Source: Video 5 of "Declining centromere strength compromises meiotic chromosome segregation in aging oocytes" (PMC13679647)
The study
The authors compare oocytes from young and older female mice, and use TRIM-Away (injected antibody plus TRIM21, which destroys the antibody's target) to remove the centromere protein CENP-A from fully grown, prophase-arrested oocytes, then film meiosis.

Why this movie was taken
It is the control for a TRIM-Away experiment using a custom CENP-A antibody (Ab1). The oocyte, from a young mouse, was injected with TRIM21 mRNA and control IgG, so CENP-A is not targeted. It was then released from prophase arrest in culture. Gray: microtubules (mClover3-MAP4 microtubule-binding domain). Magenta: chromosomes (H2B-mScarlet). Single merged panel, live confocal imaging at 37°C, one z-stack every 6 min; whether frames are projections or single planes is not stated for this movie. The film starts at germinal vesicle breakdown (GVBD); printed clock 0.0 to 14.2 h. Scale bar 10 µm. Mouse strain not stated for this movie.

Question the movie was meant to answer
How do the chromosomes and microtubules behave over time after GVBD in a control oocyte, as a reference for oocytes in which CENP-A is targeted?

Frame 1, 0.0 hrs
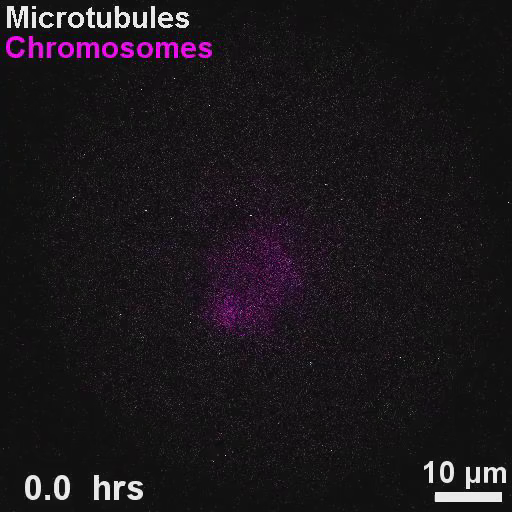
This is a fully grown mouse oocyte leaving its long prophase I arrest. Its 20 bivalents, each a pair of homologous chromosomes held together by crossovers and cohesin, have been stored in the large nucleus, the germinal vesicle. In other work, rising CDK1 activity dissolves the nuclear envelope, and microtubules then grow around the chromosomes from many acentriolar organizing centers, since the oocyte lacks centrioles. The resulting spindle becomes bipolar, captures kinetochores, moves to the cortex and segregates homologs into a small polar body. Kinetochores are built on centromeres marked by CENP-A, a histone laid down early and kept for months with little replacement. The wider experiment asks what happens when that store is removed. Here TRIM21 is paired with control IgG, so CENP-A should stay and any defects would reflect injection or imaging.

At GVBD the oocyte has no spindle yet: the MAP4 reporter gives only a faint, even signal through the cytoplasm, with no asters or bundles. H2B forms a hazy central cloud about 15–20 µm across, denser at one side, with no individual bivalents resolved. The haze is probably unincorporated H2B from the nucleoplasm plus chromatin that is loosely condensed or out of focus.

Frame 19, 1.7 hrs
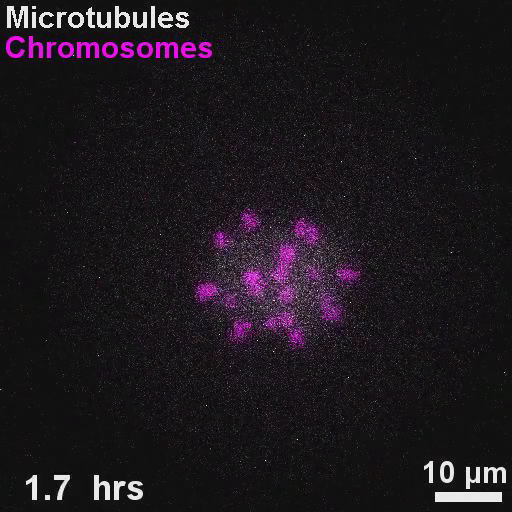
The oocyte has condensed its chromatin into separate bivalents and begun building a microtubule ball among them. Microtubules came first: faint MAP4 patches appeared near the chromatin from about 0.3–0.4 h, probably around acentriolar organizing centers, while the H2B cloud still kept its size and brightness. Compaction then came quickly, between about 0.6 and 0.8 h, when the cloud shrank into thick, bright clumps, probably through CDK1-driven condensin activity. The surrounding haze cleared, consistent with unbound H2B dispersing after envelope breakdown. By 1.4 h the microtubule patches had merged into a diffuse mass among the chromosomes.

As that mass formed, the clumps broke up and the chromosomes spread outward to about 20–25 µm across, many lying around its edge. In other mouse oocytes, microtubule growth and chromosome-arm motors push bivalents to the surface of such a ball, which probably explains the spreading here. About 15 bodies are distinguishable rather than 20, likely because some overlap or lie out of focus. No poles are visible, so the bivalents have no spindle axis to align on yet.

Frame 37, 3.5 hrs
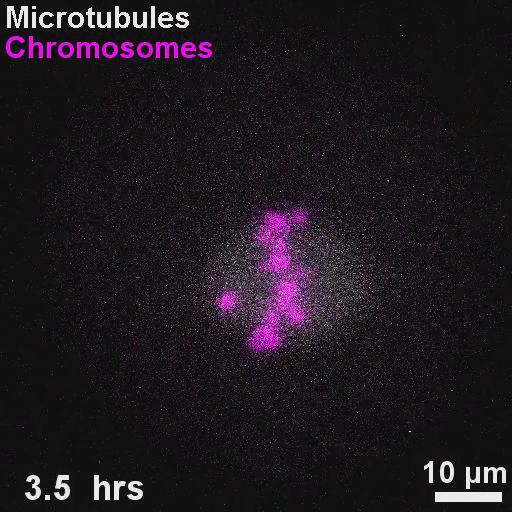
The oocyte has turned its microtubule ball into a spindle with an axis, and its bivalents are congressing to the equator. They stayed scattered until about 2.3 h, then formed an irregular ring with inner clumps by 2.6–2.9 h, probably a tilted view of the prometaphase belt described in other mouse oocytes. The MAP4-labelled mass lengthened from about 2.9 h and now extends to both sides of a chromosome band about 20 µm long. Some of the band's narrowing may be the spindle turning edge-on.

Kinesin-5 and other motors probably drive this by sorting microtubules and organizing centers toward two poles. Stable end-on kinetochore attachments usually come hours later in mouse oocytes, so arm motors and side-on kinetochore contacts probably do much of the early alignment. One bivalent lies about 8 µm off the band, toward one pole; at this stage that suggests unfinished congression rather than a segregation error. The spindle remains central, with broad, unfocused ends.

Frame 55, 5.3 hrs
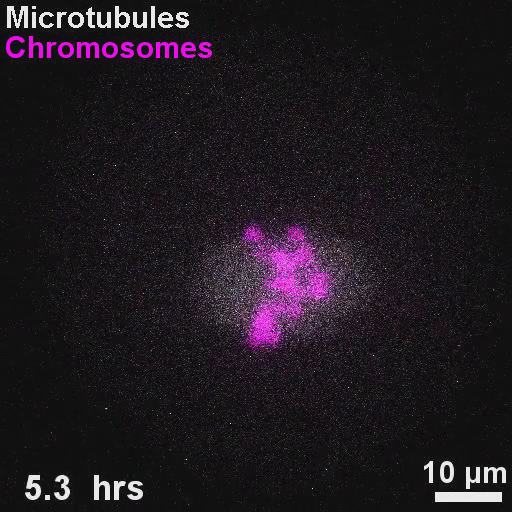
The oocyte is still in prometaphase, and its bivalents are being repositioned rather than held on a stable plate. The tight band at 3.5 h was only temporary: it loosened by 3.8–4.1 h, when two bivalents appeared about 5–8 µm off it, toward the pole opposite the earlier outlier. By 4.4 h the bivalents were scattered across the middle of the spindle, and from 4.7 h they gathered again. The original outlier probably rejoined the others by 4.7 h, though overlap prevents certain tracking. The group is now about 18 µm long and still 10–13 µm wide; some of the change may be spindle rotation.

In other mouse oocytes, kinetochore attachments at this stage are mostly unstable, and Aurora B/C kinases help release incorrect ones, so repeated capture and release probably drives these excursions. CENP-A is not targeted here, so this loose alignment need not signal centromere loss. The spindle stays bipolar, broad-ended and central, with its length steady at about 25–26 µm, and no homologs have visibly separated.

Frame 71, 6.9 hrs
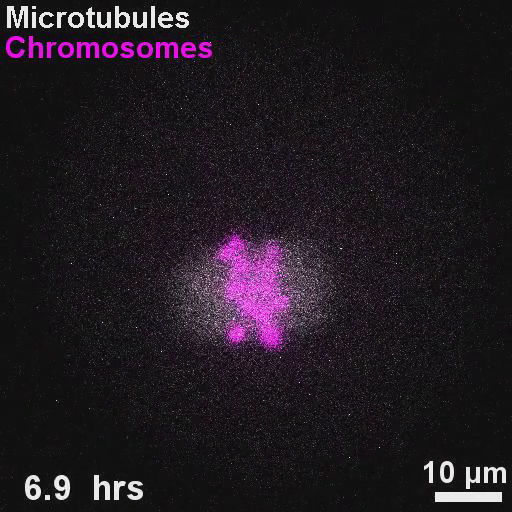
The oocyte is still in prometaphase: its bivalents aligned more tightly, then loosened again. They gathered from 5.3 h into a band about 8 µm wide by 6.1 h, but by 6.4 h one bivalent had separated to one side near the band's end. It still sits a few micrometres off, and the group has rewidened to about 10 µm. This supports attachments that are still being corrected, with opposing pulls on homologs not yet balanced. The two strands now visible at the group's upper end are probably bivalents at different depths or a slight spindle tilt; no clear separation of homologs into two sets is visible.

The spindle stays about 25 µm long and broad-ended, but has shifted about 5 µm along its own axis, fastest after 6.6 h, while the oocyte's faint outline stays roughly in place. This may be early migration toward the cortex, which in other mouse oocytes is actin-driven and pole-first, but drift within a central position remains possible.

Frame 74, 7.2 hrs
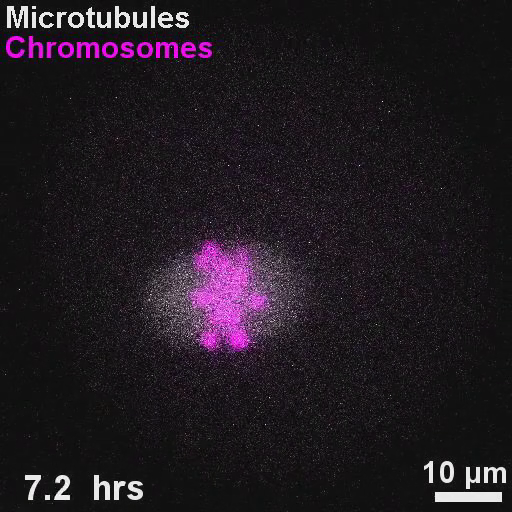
The oocyte is now moving its whole spindle off-centre while its bivalents are still aligning. The spindle and chromosomes travelled together about 4 µm along the spindle axis, slowly at first and then nearly 2 µm per 6-min step after 7.0 h, while the oocyte's outline held still. The leading pole is now about 15 µm from the cortex ahead. This makes early pole-first migration more likely than the central drift I left open. In other mouse oocytes, formin-nucleated actin drives this movement, with myosin probably pulling at the poles; actin is not labelled here.

Migration evidently does not wait for a finished plate. The main band narrowed slightly, but by 7.2 h one bivalent had slipped a few micrometres toward the trailing pole, and the outlier from 6.4 h still sits beside the band's end. Kinetochore forces probably remain unbalanced. The spindle keeps its length of about 24–25 µm, and the homologs show no anaphase separation.

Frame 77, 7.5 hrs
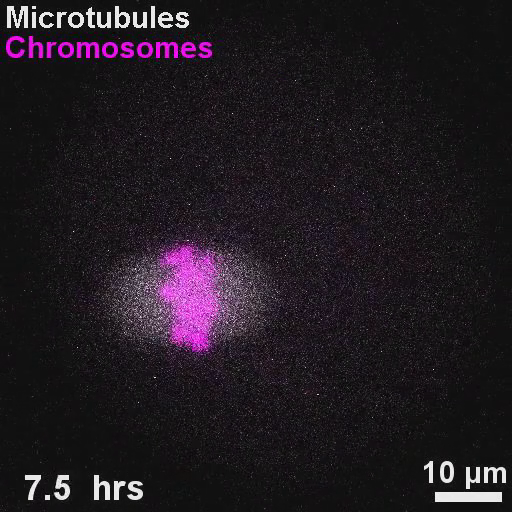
The oocyte is carrying its spindle further toward the cortex while bringing its stray bivalents back to the equator. The bivalent near the trailing pole moved back faster than the spindle was travelling and was level with the band's edge by 7.4 h, so active congression probably recovered it rather than passive carriage. The outlier from 6.4 h also closed its gap and has now merged with the band's end. The set has narrowed from about 11 to 8 µm overall, though one bivalent still bulges toward the leading pole. Earlier tight bands loosened, so this need not be a stable plate yet.

The spindle advanced about 5–6 µm along its axis at 1–2.5 µm per 6-min step, with its chromosomes still midway between the poles and its length about 25 µm. The leading pole is now roughly 10 µm from the faint cortical outline. This coherent movement further supports pole-first migration, probably driven by the unlabelled actin network. No homologs have visibly separated.

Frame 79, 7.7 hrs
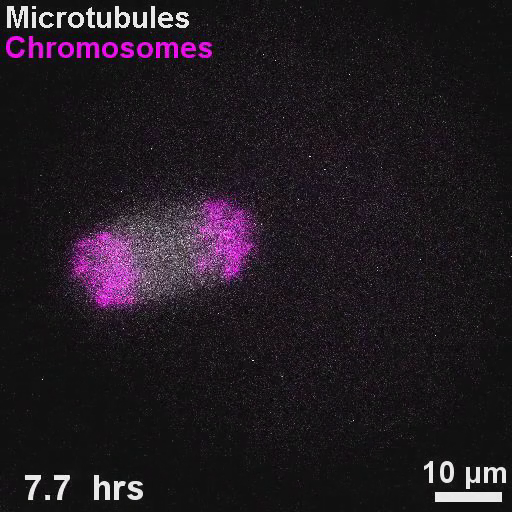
The oocyte has entered anaphase I, pulling its homologs apart within one 6-min step. The 7.5 h band proved to be the last alignment before separation: by 7.6 h two chromosome sets lay about 10 µm apart, and by 7.7 h about 18 µm. Such synchrony suggests that APC/C activated separase, which cut arm cohesin; in other mouse oocytes, shugoshin–PP2A protects centromeric cohesin, keeping sisters paired.

The chromosomes outran spindle growth, which was only about 3–4 µm, so most of the separation is probably poleward movement. MAP4 signal now lies mainly between the sets, consistent with a forming midzone. A small body trailed the inner set at 7.6 h, but nothing remains isolated in the midzone. The sets look similar in size, though chromosomes cannot be counted.

Anaphase began before migration finished. The leading set has now reached the cortex, and the oocyte's faint outline is no longer round: it bulges roughly 5 µm ahead of the leading pole, while the rest of the oocyte has shifted about 5 µm the other way. This is probably the start of the first polar body. In other mouse oocytes, such a protrusion begins only after anaphase onset, when falling CDK1 activity triggers an actin-driven push on the spindle (PMC6168559). The spindle has tilted about 15°.

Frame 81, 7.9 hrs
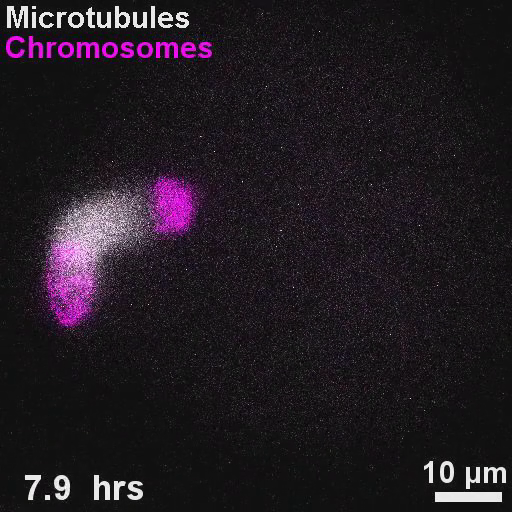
The oocyte is pushing its anaphase spindle out into a cortical bulge, the beginning of the first polar body, and the spindle bends inside it. The outline ahead of the leading pole now stands about 8–10 µm beyond the round contour of the rest of the oocyte, and the leading homolog set lies within that bulge. By 7.8 h the chromosome sets were about 22–23 µm apart, up from 18 µm. They then lay about 19 µm apart in a straight line, but still roughly 23 µm along the curved spindle, so they have not recoalesced.

The bend formed within one 6-min step. The inner set moved about 7 µm toward the bulge while the leading set turned sideways in it. Probably the spindle buckled as the actin-driven push and midzone elongation pressed its leading half against the far side of the bulge, perhaps confined by the unlabelled zona; sideways pull from the cortex is also possible.

The MAP4-labelled midzone narrowed and its peak signal nearly doubled since 7.7 h, consistent with PRC1-type bundling. In other mouse oocytes, too, the midzone narrows late in anaphase I (PMC6168559). The inner set compacted, and no chromosome lags between the sets. The flanks of the bulge are straight rather than pinched in, so no furrow is visible yet.

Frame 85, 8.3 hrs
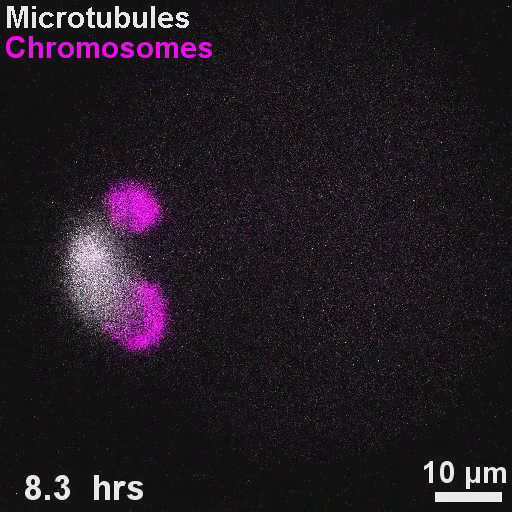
The oocyte keeps its polar body bulge while the late-anaphase spindle folds inside it, with the midzone toward the tip and both chromosome sets curled inward. The leading set swung back about 11–12 µm toward the oocyte body, fastest in the final step, while the inner set advanced about 6 µm toward the bulge. Their straight-line gap fell from 19 to about 15–16 µm, then recovered to 16–17 µm. Along the curved spindle they remain roughly 23–24 µm apart, so this is bending and rotation rather than recoalescence.

The bulge still stands about 8 µm beyond the round contour of the oocyte, so polar body extrusion is under way, but its neck shows no clear pinch. Continued midzone sliding in a confined space probably folds the spindle further; the bulge itself turning against the oocyte, or tilt in depth, could contribute. MAP4 signal now favours the midzone and leading set and has faded beside the inner one, suggesting disassembly of pole microtubules on the egg's side. The leading set forms a crescent cupping the spindle end, and no chromosomes lag.

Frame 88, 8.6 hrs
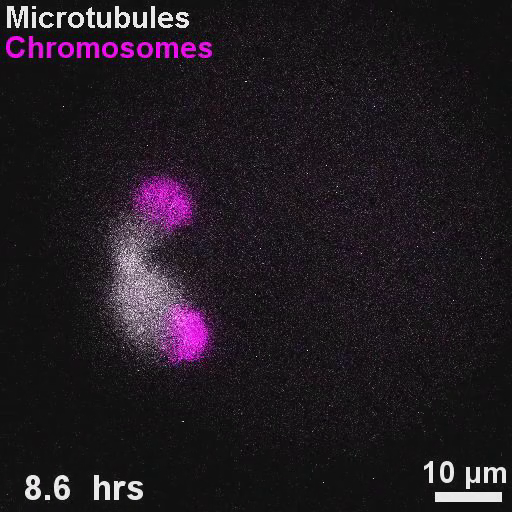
The oocyte is re-extending its folded late-anaphase spindle and drawing its microtubules into a waist beside the inner set. The straight-line gap between the homolog sets grew from about 16.5 to 21 µm by 8.5 h, then stayed near 20 µm. Most of this is probably unbending, since the sets were already 23–24 µm apart along the curve. The midzone also moved roughly 6–7 µm inward, and in the last step the inner set travelled about 4 µm the same way. The body of the oocyte stayed in place meanwhile, and the bulge came to project only about 5 µm, down from 8 µm. The bulge is therefore probably swinging out of profile, over or under the oocyte, rather than the whole oocyte drifting; partial retraction could look similar.

The MAP4-labelled bundle narrowed to about 5–6 µm near the inner set and stays broad toward the leading one, whose chromosomes packed from a crescent into a compact mass. A contractile ring at the neck of the bulge would sit at this waist, between the two sets, though microtubule bundling alone could produce it. No chromosome lags, and without a membrane label ring closure cannot be confirmed.

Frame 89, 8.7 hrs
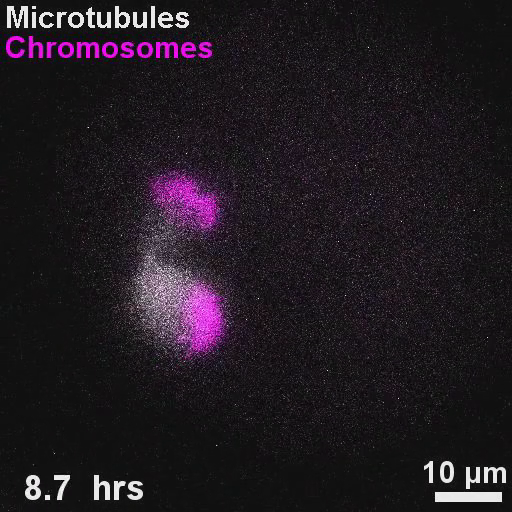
The oocyte is losing the microtubule link on the inner homolog set's side, while microtubules persist in a compact mass beside the leading set. MAP4 signal has faded over the stretch leading to the inner set, where the 8.6 h waist lay; a faint, diffuse haze still reaches that set. A break here, at the likely neck of the polar body, with the midzone left beside the leading set, also occurs in two other control oocytes of this study. It fits cytokinesis cutting the spindle there, though local depolymerization as CDK1 activity falls, or tilt in depth, could also dim that end.

The whole apparatus moved another 3–4 µm inward while the oocyte's body stayed put, and the bulge has nearly gone from the outline. The nascent polar body is probably moving over or under the oocyte, though retraction could look similar. The leading set spread into a crescent against the microtubule mass again, and the inner set became an elongated, two-lobed body; turning could contribute to both. Their gap shortened only from about 20 to 18 µm, without chromosomes between them. The leading set, which entered the bulge first, is the likelier one to be discarded.

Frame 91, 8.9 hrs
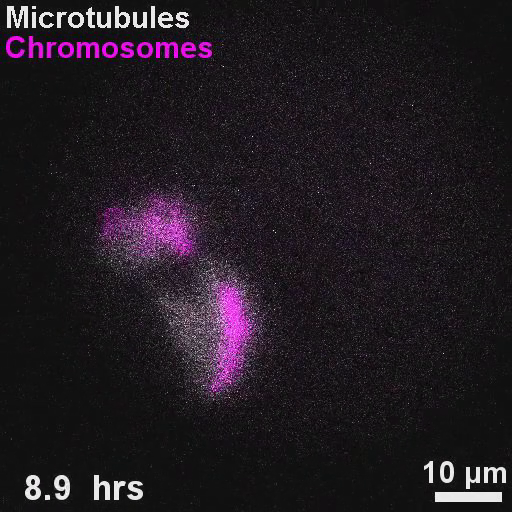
The oocyte's two homolog sets are parting and behaving differently, probably as it completes the first division. The inner set moved about 6 µm, sideways and toward the cortex, and the leading one about 5 µm inward, so their depths in this view are now reversed. Because the leading set entered the bulge first, this reversal probably shows the new polar body sliding over or under the oocyte rather than a change of fate. The leading set remains the presumed polar body set, and the inner one the egg's. Their gap stays about 18–19 µm, so the spindle is no longer lengthening.

The polar body set lengthened into a thin, curved plate about 16–18 µm long, with a fading MAP4 wedge on its cortical side, probably the remnant of the midzone, and faint signal around its edges. It may be turning edge-on or starting to organize new microtubules. The egg set loosened, dimmed and extended a side lobe; weak MAP4 signal surrounds it. A dark gap now separates most of the two microtubule regions, supporting continued midzone breakdown and probably polar body cytokinesis, although no membrane is labelled.

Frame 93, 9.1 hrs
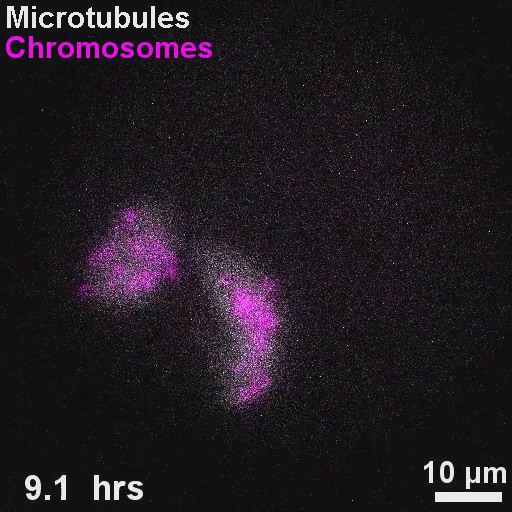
The oocyte is apparently leaving anaphase I and rebuilding microtubules around each homolog set, without visible chromatin decondensation. In other mouse oocytes, CDK1 activity rises again without an interphase and chromosomes nucleate the meiosis II spindle. The egg set slid about 6 µm sideways along the cortex and broke into clumps within a rounded MAP4-labelled region about 16 µm across, plausibly the start of that spindle.

By 9.0 h most of the MAP4 wedge beside the polar body set had faded, and signal now wraps that set along both sides and past its ends. Its smooth plate has become uneven, about 20 µm long, with separate bodies at both ends. Its chromosomes therefore probably also remain in an M-phase state and organize microtubules; some of the change may still be turning.

A narrow dark gap now separates the two microtubule regions, strengthening the case for cytokinesis, though no membrane is visible. The sets stay about 19–20 µm apart, so the old spindle is probably no longer driving separation.

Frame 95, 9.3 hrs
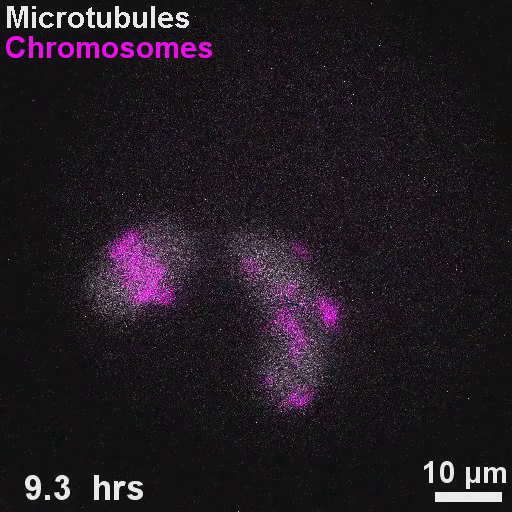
The oocyte's two homolog sets now organize differently: the egg set looks orderly, while the polar body set scatters. The egg set was still a clumpy disc at 9.2 h, then within one step became a bar about 13 µm long and 5 µm wide, flanked by microtubules on both sides. It may be a disc turned edge-on in a bipolar array, though rapid congression could contribute. Such spindle-like order fits early assembly of the meiosis II spindle.

The polar body set broke up progressively into at least six bodies over about 22–24 µm, several near the edges of an elongated MAP4-labelled mass. This resembles the chromosome spreading at 1.7 h: growing microtubules probably push the chromosomes, each still a sister pair, apart.

The dark gap widened from about 2 to 4–5 µm as the polar body set moved roughly 7 µm away, taking the sets from about 20 to 25 µm apart, so the old midzone no longer visibly links them.

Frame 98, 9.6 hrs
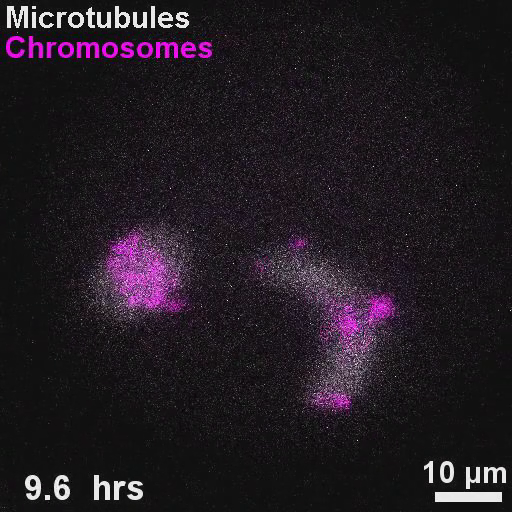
The polar body set is drawing its microtubules into a long, bent array, with its chromosomes incompletely gathered. Its MAP4-labelled mass thinned into two arms, together about 32 µm long. A central cluster lies at the bend and another body just outside it. Both moved about 8 µm inward while the upper end barely moved, so the array folded rather than simply drifting. Chromosomes remain at both ends, so alignment is unfinished. Motor-driven bundling probably draws the arms out, while uneven growth or a confining polar body cortex could bend them. A long, bent microtubule array also formed beside the discarded set in another control oocyte of this study, so the shape does not argue against a polar body.

The egg set widened from a 5 µm bar into a rounded patch about 12 by 9 µm, briefly dim in its centre, within a MAP4 halo. This supports a disc tilting in and out of edge-on view, rather than rapid congression at 9.3 h, though loosening could contribute.

The gap between the arrays grew to about 10 µm, and the egg set stayed near the cortex, so the two now behave as independent units.

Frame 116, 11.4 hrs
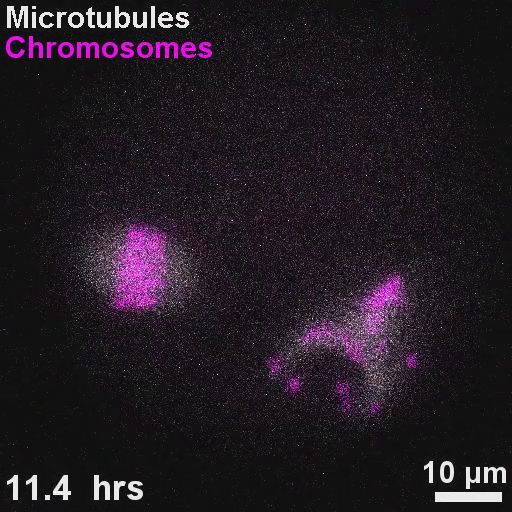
The oocyte is assembling an orderly meiosis II spindle around the egg set near its cortex, while the polar body set becomes more disorganized. The egg chromosomes stayed in a clumpy patch until about 10.5 h, then narrowed to a plate about 13 by 7 µm, with MAP4 signal on both sides in a spindle about 16–18 µm long. Slow congression of sister pairs probably explains much of this, though tilt toward edge-on view could contribute. No sisters visibly separate.

The other array curled further until about 10.5 h, bringing its arm tips from about 23 to 14 µm apart around a round, MAP4-poor area, perhaps a vesicle or other barrier. The chromosome bar at one tip split into separate bodies, and others now dot the arms; the lower arm's microtubules faded. It never formed a plate.

This contrast supports the earlier assignment: the set that stayed in the oocyte builds a compact bipolar spindle, and the one that entered the bulge does not. The outline is round again with both sets inside it, so the polar body probably lies over or under the egg; failed cytokinesis remains possible without a membrane label.

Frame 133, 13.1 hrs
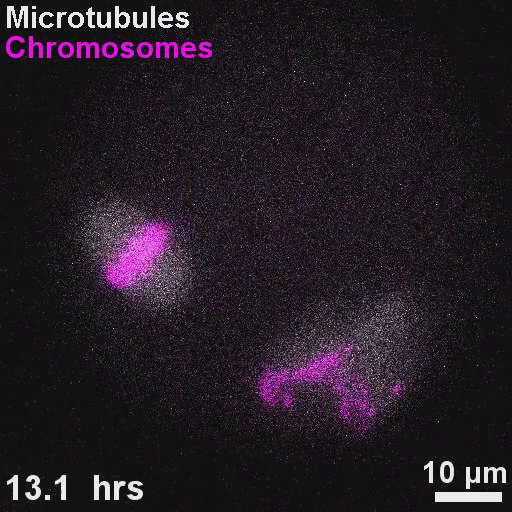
The oocyte has drawn the egg set into a tight plate on a bipolar spindle, as expected for approach to metaphase II. The plate narrowed from about 7 to 4–5 µm while staying about 12–13 µm long, probably through completed congression plus some turning edge-on. Its spindle, now up to about 20 µm long, rotated roughly 35–40° with the plate, mostly by 12.8 h. This may be reorientation relative to the cortex, probably through cortical actin forces. The plate shows no split, so sisters probably remain together; in other mouse eggs, Emi2 restrains APC/C and maintains this arrest.

The polar body set clumped rather than aligned: its bar moved about 12 µm along the MAP4-poor area, and scattered bodies joined into a dimmer, nearly continuous arch. Its MAP4 arms dissolved into a diffuse patch, mostly to one side: the peak signal fell by roughly 40% but the total by less than 10%. This suggests that its microtubules collapsed and released the reporter. The diffuse signal stays within a patch about 22 µm across and does not brighten the egg's cytoplasm, as it should if the cytoplasm were shared. That makes a separate, possibly degenerating, polar body more likely, though no membrane confirms it.

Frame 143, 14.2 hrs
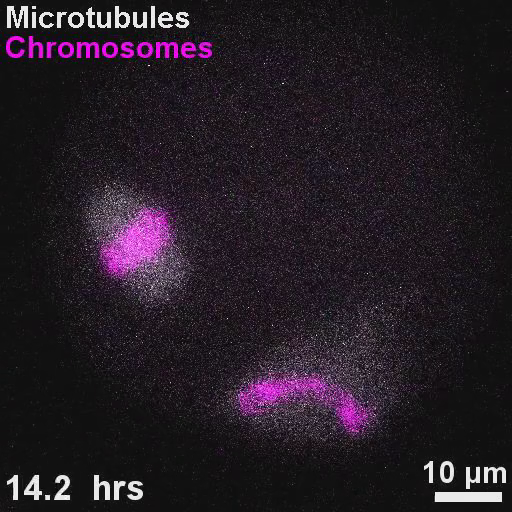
The oocyte is holding its egg chromosomes at metaphase II, as expected of an egg awaiting fertilization. The bipolar spindle keeps its length and its orientation for over an hour, so the earlier rotation has largely stopped. The plate varies only slightly in width, around 5–7 µm, probably through small tilts and chromosome oscillations; sisters show no lasting separation. This stability fits Emi2-mediated arrest, although APC/C activity is not measured.

The other set keeps consolidating: its detached body joined the rest by about 13.6 h, and the ragged arch became a smoother curved band about 20 µm across. Its MAP4 signal did not so much fade as spread: it fell by more than half on the side that had been brightest and filled the formerly MAP4-poor hollow, while the total dropped only slightly. This argues against a lasting barrier there. The signal is now a rounded patch about 22 µm across, roughly twice as bright as the egg's cytoplasm and not leaking into it. Chromosome clumping after spindle collapse inside a closed polar body is the likeliest reading, without membrane proof.

For this control, the reference is loose but recoverable prometaphase alignment, anaphase I without visible laggards, a cortical bulge around the leading set, and a metaphase II plate.

